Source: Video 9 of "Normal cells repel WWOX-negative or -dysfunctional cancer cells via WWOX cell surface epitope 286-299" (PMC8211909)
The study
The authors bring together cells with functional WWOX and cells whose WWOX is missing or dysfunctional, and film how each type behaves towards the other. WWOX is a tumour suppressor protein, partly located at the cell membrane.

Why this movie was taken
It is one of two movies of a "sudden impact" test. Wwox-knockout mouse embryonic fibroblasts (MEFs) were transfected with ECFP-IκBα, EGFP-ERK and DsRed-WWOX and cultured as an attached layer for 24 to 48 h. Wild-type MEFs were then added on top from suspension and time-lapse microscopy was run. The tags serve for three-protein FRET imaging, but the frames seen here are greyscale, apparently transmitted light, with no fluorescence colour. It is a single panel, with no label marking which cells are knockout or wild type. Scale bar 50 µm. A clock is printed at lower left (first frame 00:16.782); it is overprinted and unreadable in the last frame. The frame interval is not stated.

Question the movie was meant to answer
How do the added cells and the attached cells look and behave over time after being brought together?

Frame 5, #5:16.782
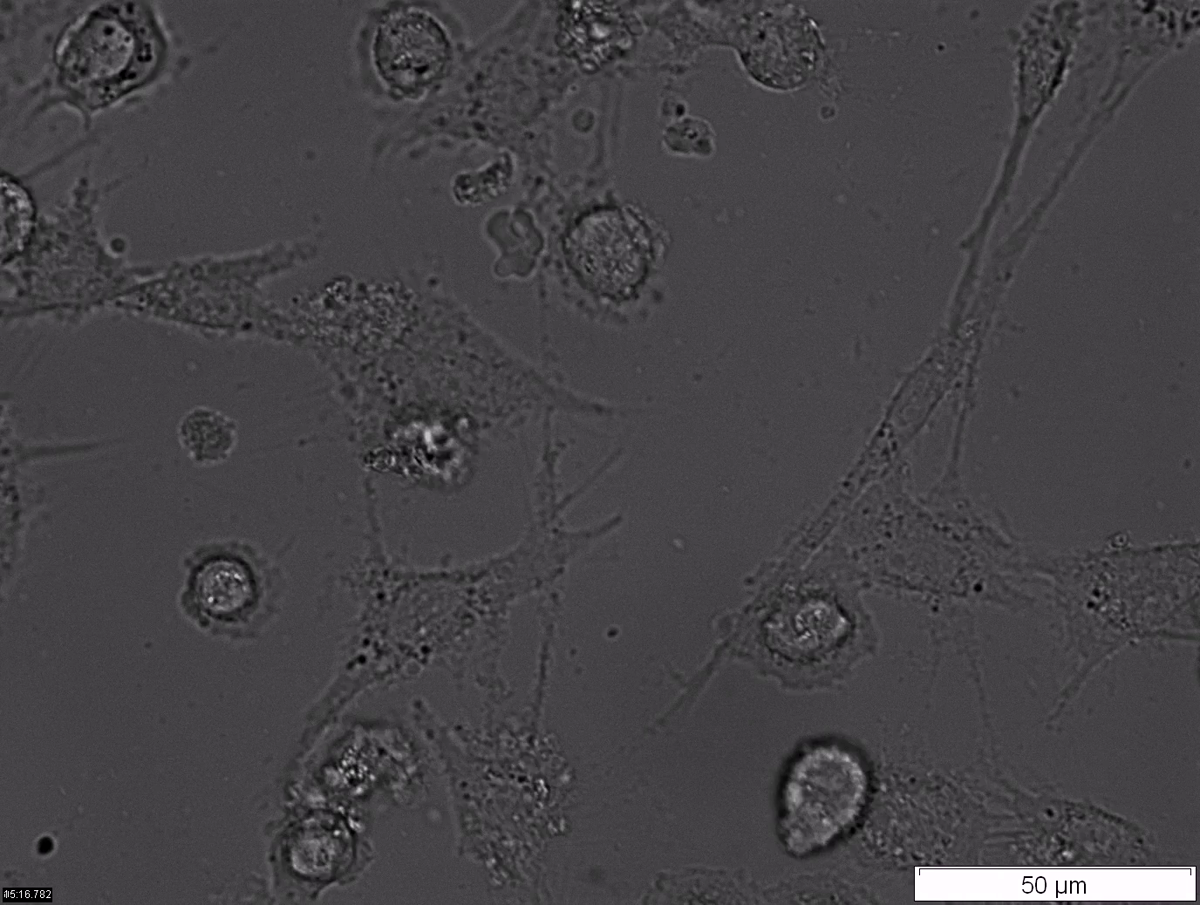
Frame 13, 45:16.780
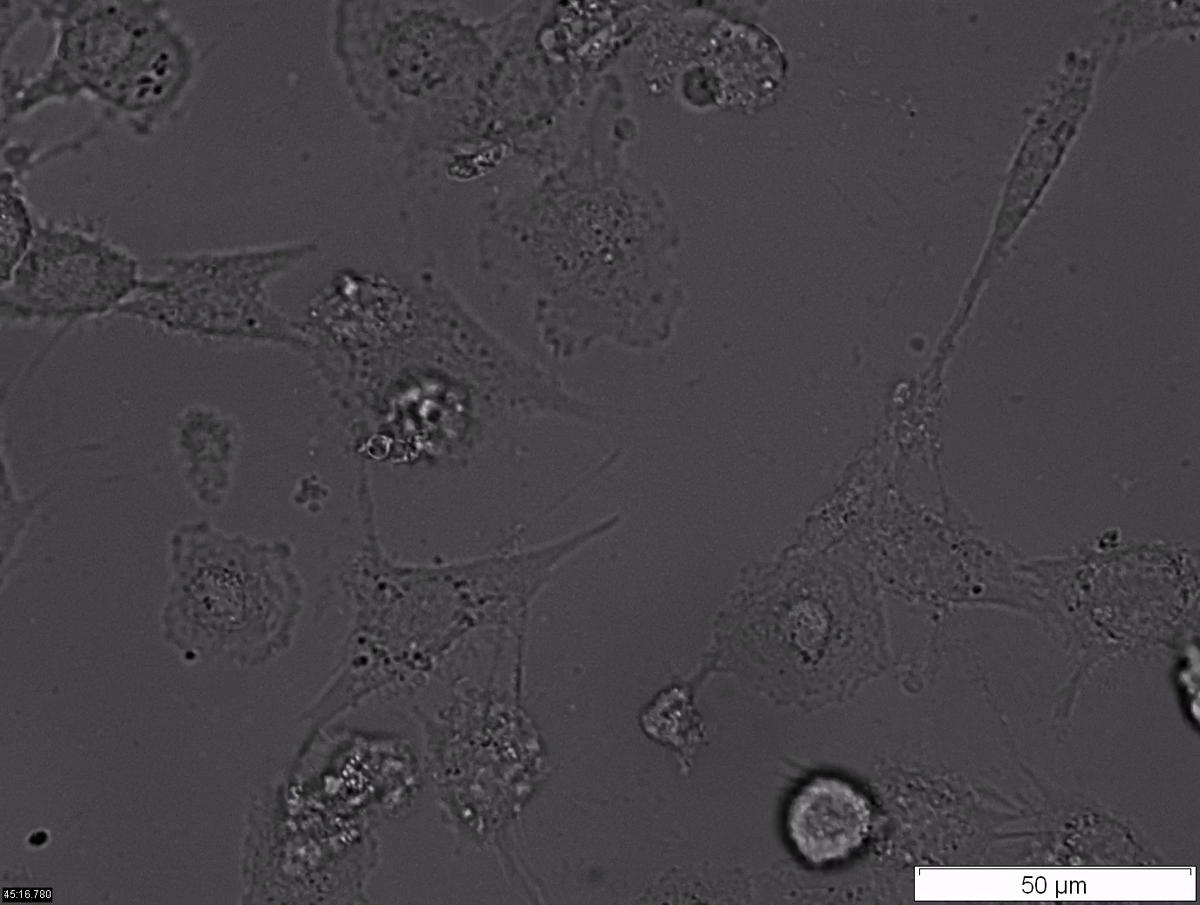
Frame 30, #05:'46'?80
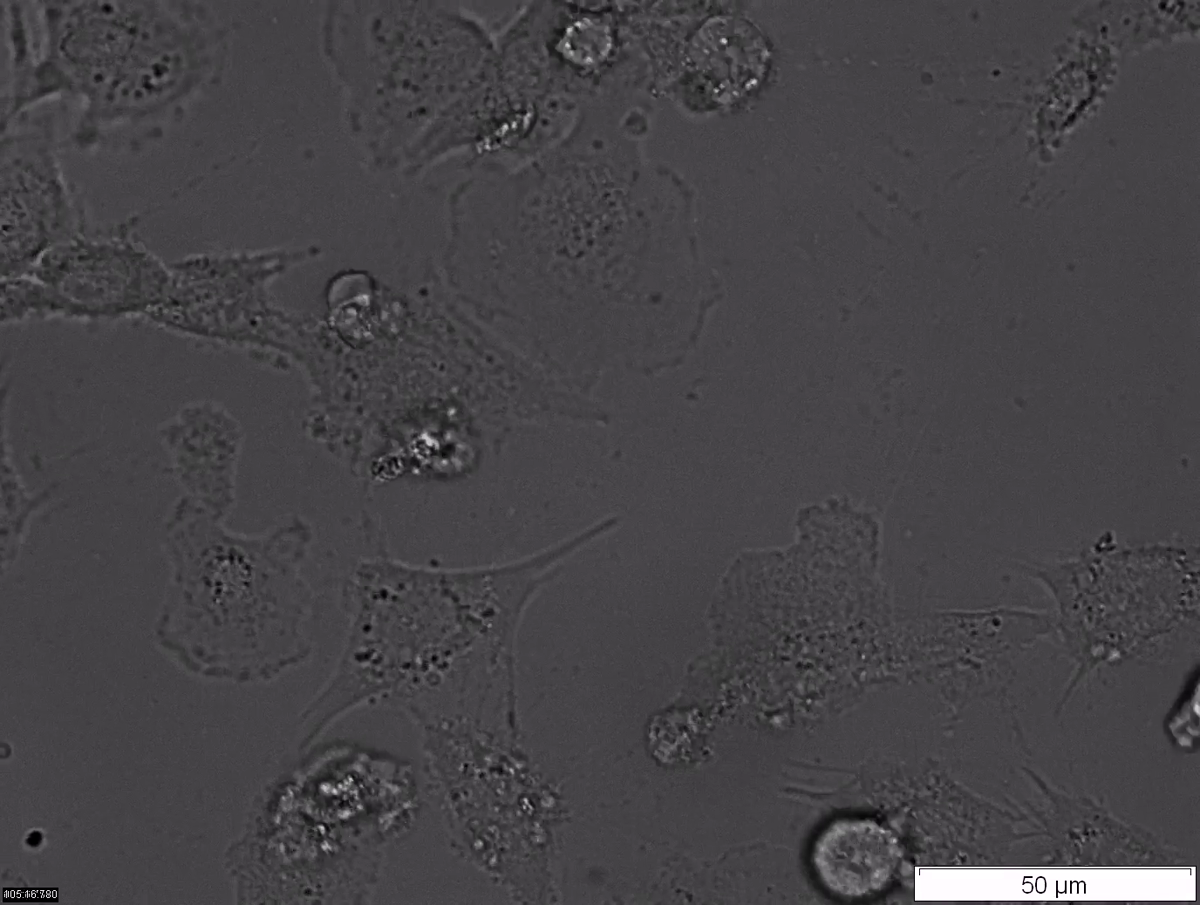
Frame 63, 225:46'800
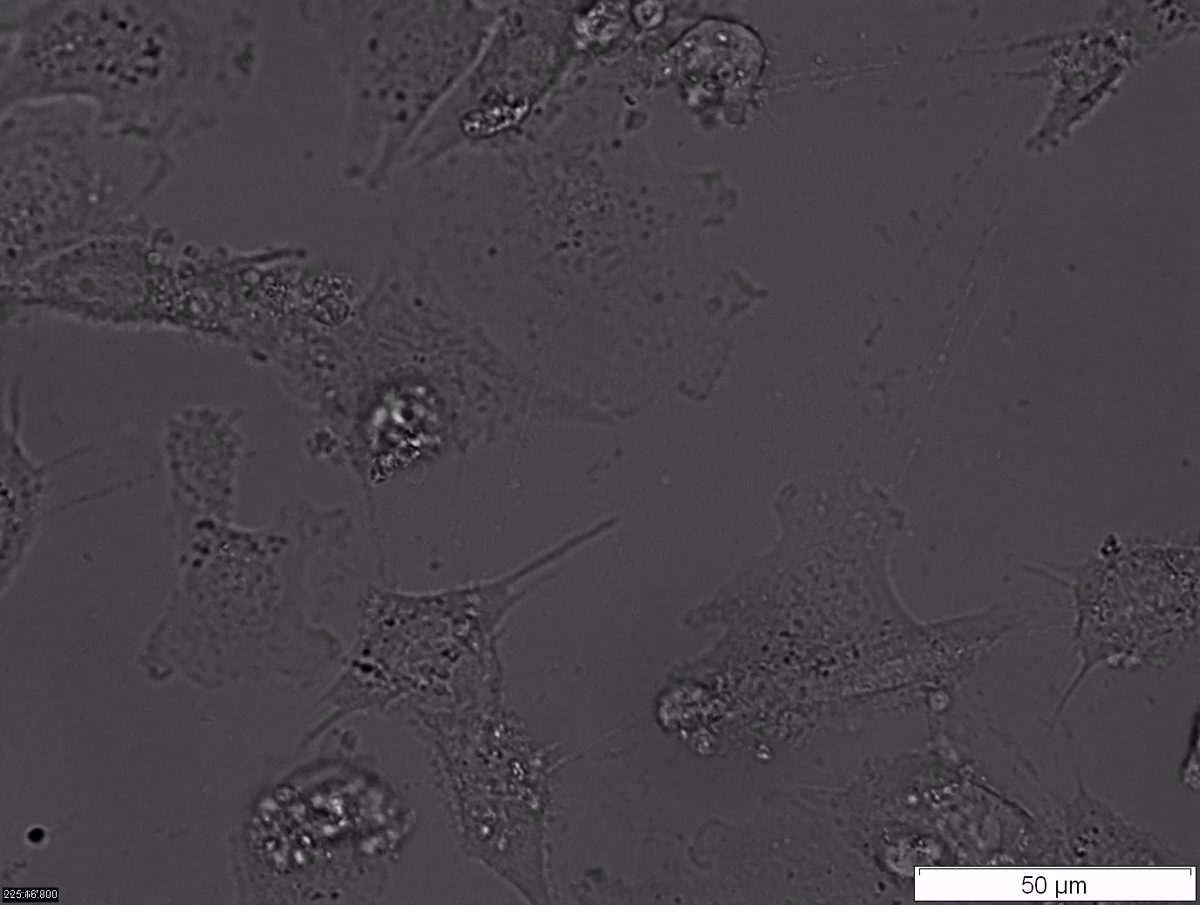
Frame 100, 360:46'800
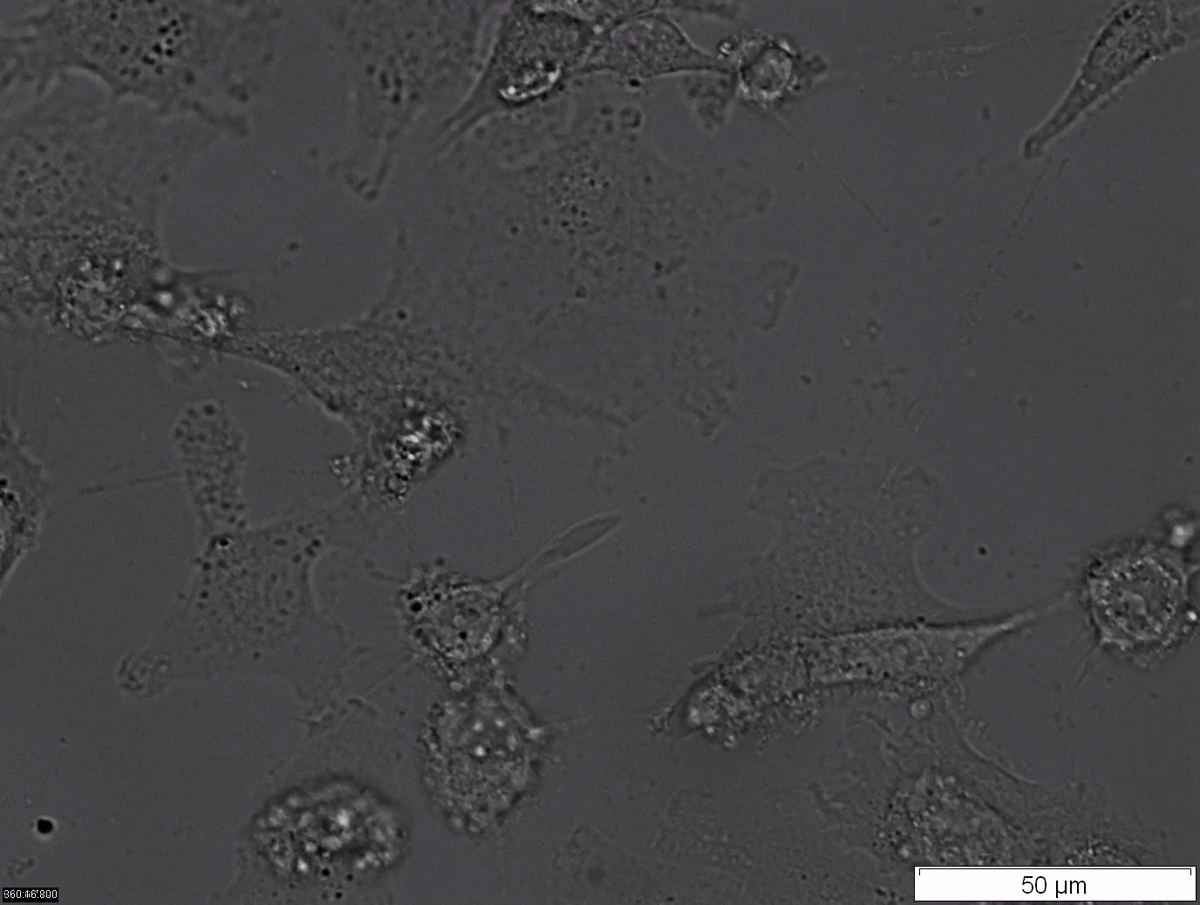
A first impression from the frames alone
A small, apparently anucleate fragment spreads, stays adherent for about 22 h, then collapses like a dying cell. Seen: the body is absent at frame 1, when attached-cell processes cross this spot. By frame 5 those processes are gone and a granular body roughly 10 µm across sits there. It elongates to about 20 µm by frames 13-23 and touches the thin cell by frame 30. It shows no visible nucleus, and a fine straight strand links it to the left-edge cell for hours. It stays flat until about frame 355, then contracts to a knobbly remnant over frames 366-378. Established: cytoplasts and cell fragments can spread and contract without a nucleus. Inference: this is a piece pinched off a retracting process. If so, spreading, long-lived adhesion and delayed collapse all ran without a nucleus. The notes call it a dying cell or fragment but do not follow its whole history.

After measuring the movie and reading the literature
Small cell-like body spreads, persists, then shrivels
One body smaller than an ordinary whole fibroblast stuck to the dish, spread like a cell, stayed for about 21 hours and then shrank within about half an hour; whether it had a nucleus, and which cell it came from, were not tested.

What failed comes first. Three tests the idea needs cannot be run: there is no image between frame 1 and frame 5, which are 15 minutes apart, and I found no nuclear dye or death marker for this test. A substitute nucleus test failed its control: at frame 84 fully flat neighbouring cells show no clear nucleus either. So 'no visible nucleus' says little.

What is seen is solid but concerns one body. It is absent at frame 1 and present in all 96 later distinct images. It starts as a granular disc about 10 µm wide, spreads roughly 2.5-fold over four to five hours, touches a thin neighbour by 60-75 minutes and becomes a narrow wedge. It holds its area to 1290 minutes, then falls from about 275 to 146 µm² by 1320 minutes, and stays a knobbly remnant. The strand is better read as substrate-bound retraction fibre, whose beads remain after the collapse.

Its small size, against one nearby added cell of 17 x 13.5 µm, makes a fragment without a nucleus more likely than not, about 60%. A small whole cell remains a serious rival. A knob on crossing processes at frame 1 lies within about 3 µm of the later body, which favours pinch-off. But frames 1 and 5 could not be registered decisively, and two other small bodies arrive within single intervals, so settling from the added suspension is as likely. The FRET movie of this field is blank over the body but also over the adjacent cell, so parentage stays open.

The paper does not describe this history in the passages read. In the 24-hour panel of Fig. 2b and Supplementary Fig. 6b, a white star lies about 15 µm from the remnant and probably labels it an apoptotic wild-type cell. Neither its genotype nor its being a whole cell can be established from these data. That is a caution about one star, not about the paper's other stars.

Spreading without a nucleus is known for prepared cytoplasts, and torn rear fragments of infected endothelial cells crawl for hours. If this is a fragment, what is left as new is one spontaneous fibroblast case lasting about 21 hours. It was not seen in either of the two other movies viewed, one of them only on a single sheet. The cause of the contraction is untested. A nuclear dye, a membrane label for each population and imaging every minute in the first quarter hour would decide it.

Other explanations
1. Fragment or apoptotic body carried in with the added wild-type suspension (about 30% overall). For: size, arrival within 15 min, 2 other bodies arriving. Against: already flat and in focus at 15 min; coincides with the process node.
2. Small whole cell, probably wild type, with an unseen nucleus (about 38%). For: spreads and contracts like a cell; nuclei of flat cells are not visible here; the authors appear to star the remnant as a dying wild-type cell. Against: small size, one cell compared.
3. Artefact or inert debris (under 3%). Against: present in every distinct image from frame 5, active shape change and contraction.
Parent test by sensor: Video 8 has 0 positive pixels over the body in 97 images, but also 0 in the adjacent thin cell, against a median of 3,992 in a positive region. It does not support a sensor-expressing knockout parent, and cannot exclude an untransfected one.

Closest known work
Nearest opened: PMC4063953 (passages). Endothelial cells infected with a Bartonella mutant failed to retract the rear; the thin connection broke and fragments left behind migrated for a few hours, then halted, while the nucleus stayed with the cell body. Same: a piece of cell acting by itself on the substrate. Differs: infection-induced, endothelial, separation filmed, hours not a day. PMC7500557 (passages opened): drug- and centrifuge-made cytoplasts fully spread 3-5 h after reseeding. Same: spreading without a nucleus. Differs: deliberate enucleation; no day-long fate in the passages read. PMC11473597 and PMC9786993 (abstracts only): migrasomes on retraction fibres, not described there as spreading. PMC12376581 (abstract only): nuclei-free fragments shed by tumour cells in narrow channels. Left as new, if it is a fragment: one uninfected fibroblast case lasting about 21 h and ending in contraction.

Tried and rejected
Pinch-off between frames 1 and 5: no such images, duplicates only. Registration of frames 1 and 5 by phase correlation and by substrate specks: not decisive. Nucleus visibility control: failed as a control, since fully flat cells show no clear nucleus. Automatic outlines merged with the neighbour from frame 17, replaced by hand-limited regions to frame 117 and a fixed window for the collapse. Sensor in Video 8: blank, not discriminating. Frame 9 knob as a second spreading fragment: stays on a cell process and joins a larger group. Video 11 small body: does not spread. Search on survival of enucleated cells: nothing useful.

